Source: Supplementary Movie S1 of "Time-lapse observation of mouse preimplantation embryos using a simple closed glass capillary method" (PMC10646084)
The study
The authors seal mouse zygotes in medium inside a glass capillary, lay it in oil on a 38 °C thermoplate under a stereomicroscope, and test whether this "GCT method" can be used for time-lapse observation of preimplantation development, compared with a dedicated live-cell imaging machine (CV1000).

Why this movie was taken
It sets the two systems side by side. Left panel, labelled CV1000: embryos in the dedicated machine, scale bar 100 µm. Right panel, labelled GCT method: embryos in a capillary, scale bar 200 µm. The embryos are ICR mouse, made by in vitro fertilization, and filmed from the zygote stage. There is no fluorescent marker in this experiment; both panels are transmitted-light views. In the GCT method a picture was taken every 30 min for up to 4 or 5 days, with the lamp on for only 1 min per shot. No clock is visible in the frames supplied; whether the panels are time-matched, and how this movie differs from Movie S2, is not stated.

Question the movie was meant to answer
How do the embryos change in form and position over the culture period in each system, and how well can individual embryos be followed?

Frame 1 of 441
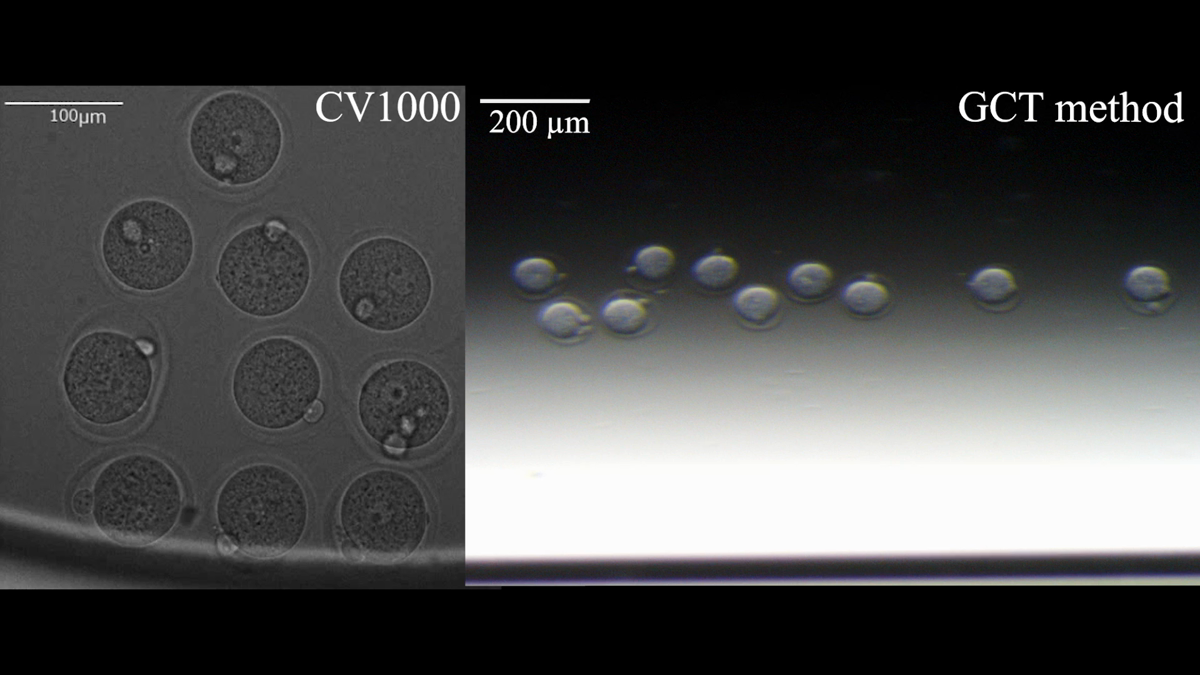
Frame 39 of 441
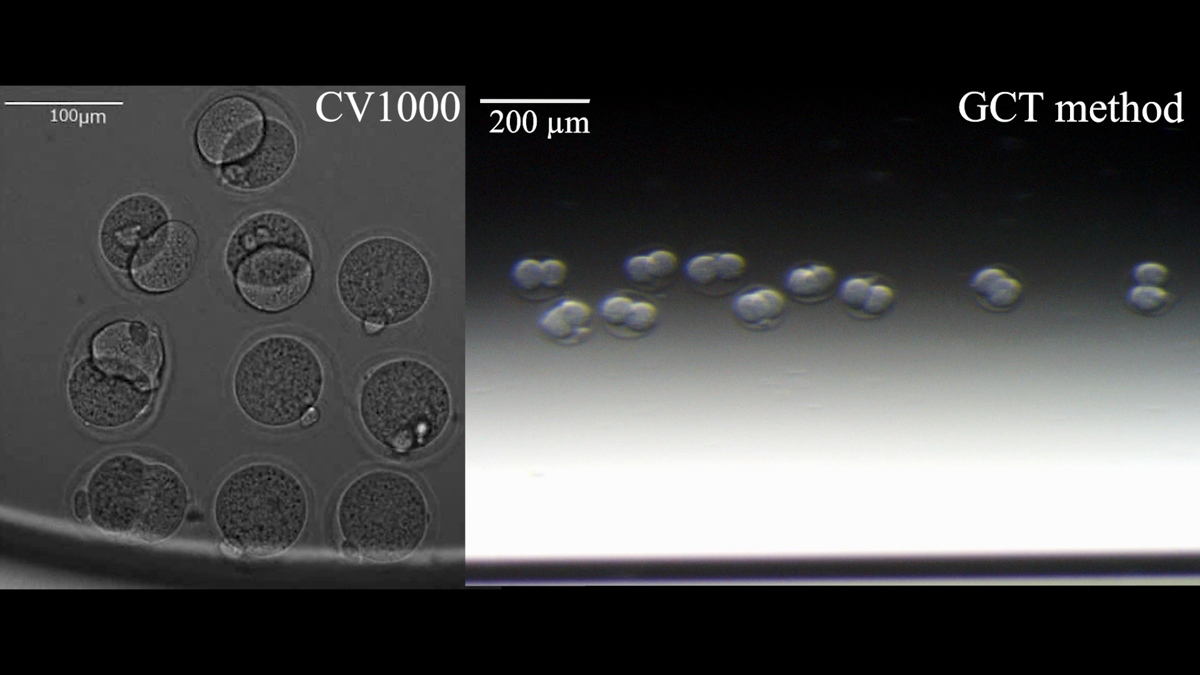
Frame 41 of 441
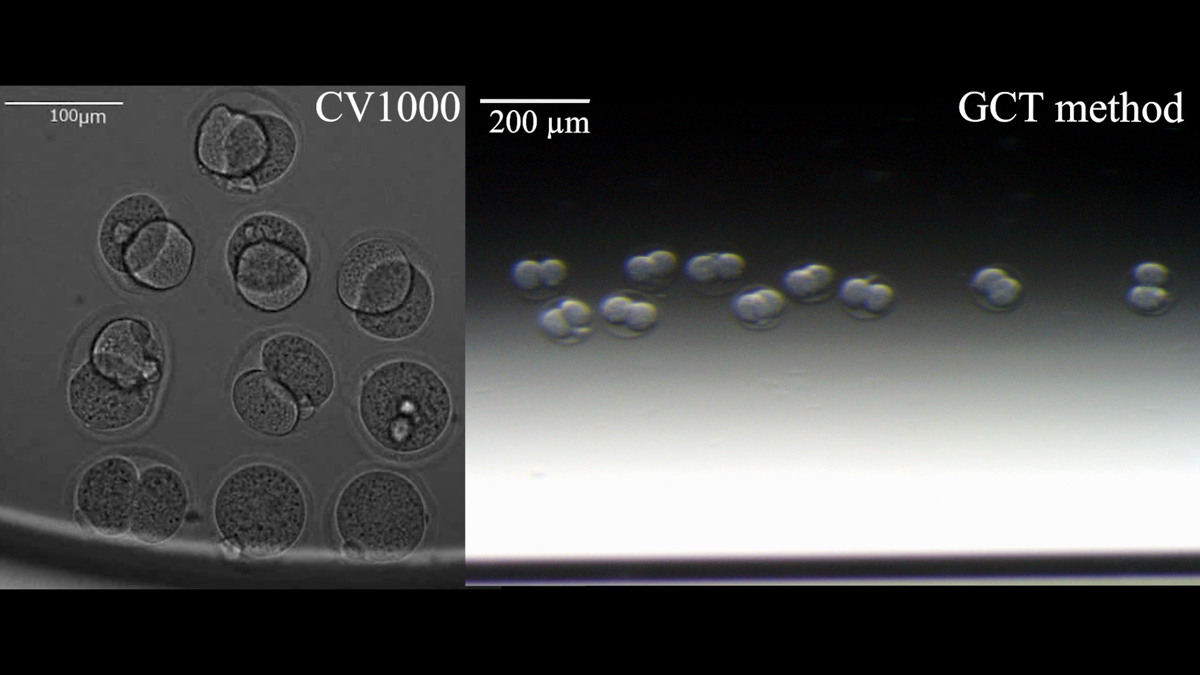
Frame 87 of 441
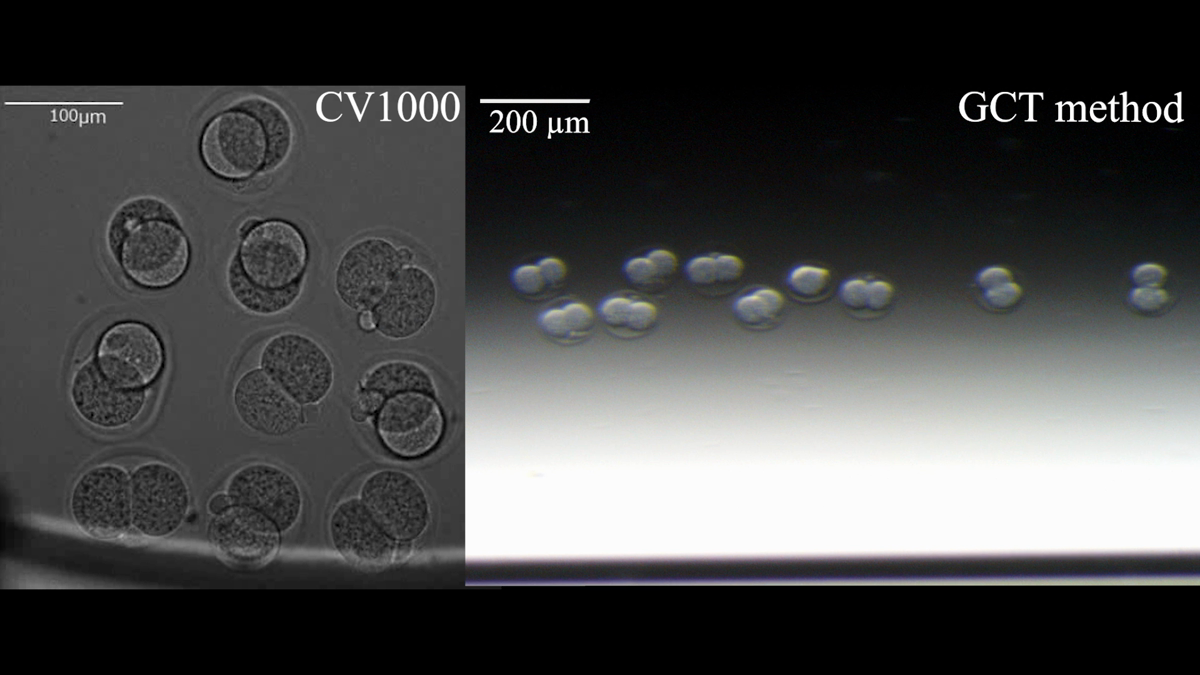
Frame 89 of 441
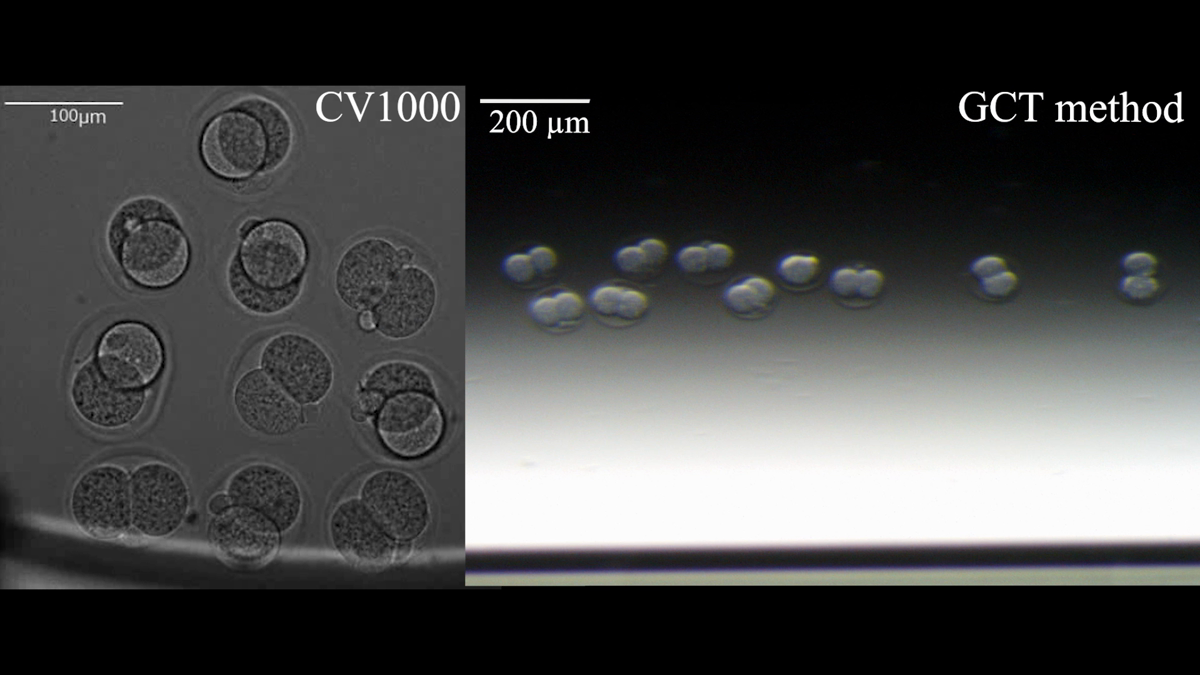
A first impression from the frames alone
Late first cleavage foreshadows late cavitation, with one exception. Frames: at 39 five embryos are two-celled or furrowing and five are single cells. All three later laggards, and the late cavitator in the right column, come from the late five. All of the early five become clear, expanding blastocysts. Established: early cleavage timing is used as a marker of competence in several mammals. Inference: a delay present before major genome activation, such as late fertilization, damaged cytoplasm or chromosome errors, may persist to the blastocyst. The pattern is post hoc, n is 10, and the laggards also sit next to one another, so local culture conditions are a confounder.

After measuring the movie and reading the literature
First-division time did not flag slow embryos
In these mouse embryos the time of the first division said little about which would be slow to form a fluid-filled blastocyst, whereas embryos that stayed longer at the two-cell stage tended to be slower later, clearly in two recordings and not reliably in a third.

Tests that failed or could not be run come first. Scoring was by one unblinded reader; no movie carries a nuclear marker in embryos followed to blastocyst; positions were not randomised. The replacement pattern I propose is not significant in one of three embryo sets.

Ten embryos are followed in the CV1000 panel. At frame 39 five have cleaved or are furrowing and five have not. All three embryos that end small or collapsed, E6, E7 and E10, come from the late five; all five early embryos expand. The first reader saw something real.

The rule drawn from it does not hold. First cleavages span about two hours, if images are 30 min apart as stated for the capillary panel. The 'exception', E9, is last to cleave and first to cavitate. E1, among the first to cleave, cavitates seventh. E4, called a late cavitator, makes a cavity at frame 364, loses it and refills. First cleavage and cavitation are unrelated in the ten CV1000 embryos (rho 0.12), the ten capillary embryos beside them (0.25) and 19 embryos of Movie S2 (-0.11); none is significant. Removing one outlier lifts the first two to 0.56 and 0.58, still not significant, so a weak effect remains possible.

Time spent two-celled does better. Against the time still needed to cavitate it gives 0.85 in CV1000 and 0.63 in S2, but only 0.42 (p 0.23) in the capillary panel. Two of the three laggards had the longest two-cell stages; E7 did not. Four-cell duration is as informative in CV1000 (0.85), so the simplest reading is that slow embryos stay slow after the first division. That genome activation, which occurs at the two-cell stage in mouse, is the cause is untested.

Position is a live confounder: the laggards are neighbours, a clustering matched by 3.3% of triples, though E9 sits beside two of them. Chromosome errors lower blastocyst rate in the same strain but cannot be seen here.

The source paper plots all stages as group distributions and remarks that ICR embryos differ in speed (Fig 4d, Table S5), without linking early and late times per embryo. The idea is known: in 3,354 human embryos intervals beat absolute times. In mouse, loss of maternal Plag1 lengthens the two-cell stage but pace then recovers, which warns against a general rule. What is left is a small mouse example, worth only a blind rescoring of the authors' 143 and 168 embryos.

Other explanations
1. Early cleavage marks competence and small n hides it. For: 3 of 3 CV1000 laggards are late cleavers; rho 0.56 without E9; GCT rho 0.58, p 0.11 without G4; in S2 the non-cavitating T10 seems to cleave late (about frame 20, uncertain). Established in pig and cow. Against: dropping outliers after the fact, still not significant; S2 shows no trend (T8 cleaves early, frame 16, and lags; T6 at 18 is among the first of its capillary to cavitate). About 20%.
2. Local position. For: laggards E6, E7 and E10 are neighbours; only 3.3% of triples are as tightly packed; first-cleavage time itself rises to the right (0.71) and down (0.73) the field. Against: E9, beside E6 and E10, cavitates first. About 25% as contributor, not excluded.
3. Chromosome errors at early mitoses. For: ICR IVF embryos with micronuclei have a lower blastocyst rate (PMC6972754). Against: no nuclear marker here. About 30% for some of the three laggards, untested.
4. Simple persistence: a slow embryo is slow at every stage after the first cleavage, with nothing particular about the two-cell stage. For: four-cell duration 0.85 and 8-cell time 0.88 in CV1000. Not distinguishable here from the best explanation's mechanism; about 60%.
5. Artefact (splices, focus). Duplicates are even and divisions plain by eye. Under 5%.

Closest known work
Nearest opened: PMC4294863 (passages): 3,354 human embryos; absolute cleavage times are weak predictors of blastocyst (AUC <0.7), intervals better (t8-t5 AUC 0.778); cites cc2, the two-to-three-cell interval. Same idea. Differs: human, blastocyst quality not cavitation time. Note our data show an advantage of interval over absolute second-division time only in CV1000.
PMC6557853 (passages): mouse embryos without maternal Plag1 spend about 3 h longer at the two-cell stage, then regain normal pace and reach blastocyst as often as wild type; cites Wong 2010 for human two- and four-cell duration. Differs: genetic cause, no carry-over, which speaks against a general rule.
PMC6972754 (passages): mouse ICR IVF, early segregation errors with micronuclei lower blastocyst rate; no timing test in passages read.
PMC11503402 (passages): review; early cleavage and time between first and second mitosis both listed as competence markers; delayed divisions in stressed mouse embryos.
Not opened, abstract openings only: PMC5669469 (pig), PMC6570898 (cow), PMC4380892 (human).
Left as new: only a small per-embryo mouse example.

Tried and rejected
First-cleavage rank as predictor: no significant link in CV1000, GCT or S2. Against time remaining to cavitation: 0.12, 0.25 and -0.42 (p 0.09). Dropping E9 (0.56) or G4 (0.58): post hoc and not significant. Fisher at frame 39: p 0.048 only if E4 counts as a laggard. Two-cell duration vs remaining time failed in GCT (0.42, p 0.23). 'Two-cell stage alone sets the pace' rejected: four-cell duration does as well. Automated first-threshold detection failed in CV1000 (every embryo triggered at frame 23); only largest peaks used, off for 3 of 10. In S2, T4 (blurred) was excluded, and T8 and T10, two of the late or failing embryos, had no reliable second-division time, so the S2 interval test omits them. Not run: blind rescoring, nuclear marker, position randomisation (cannot be done on these files).

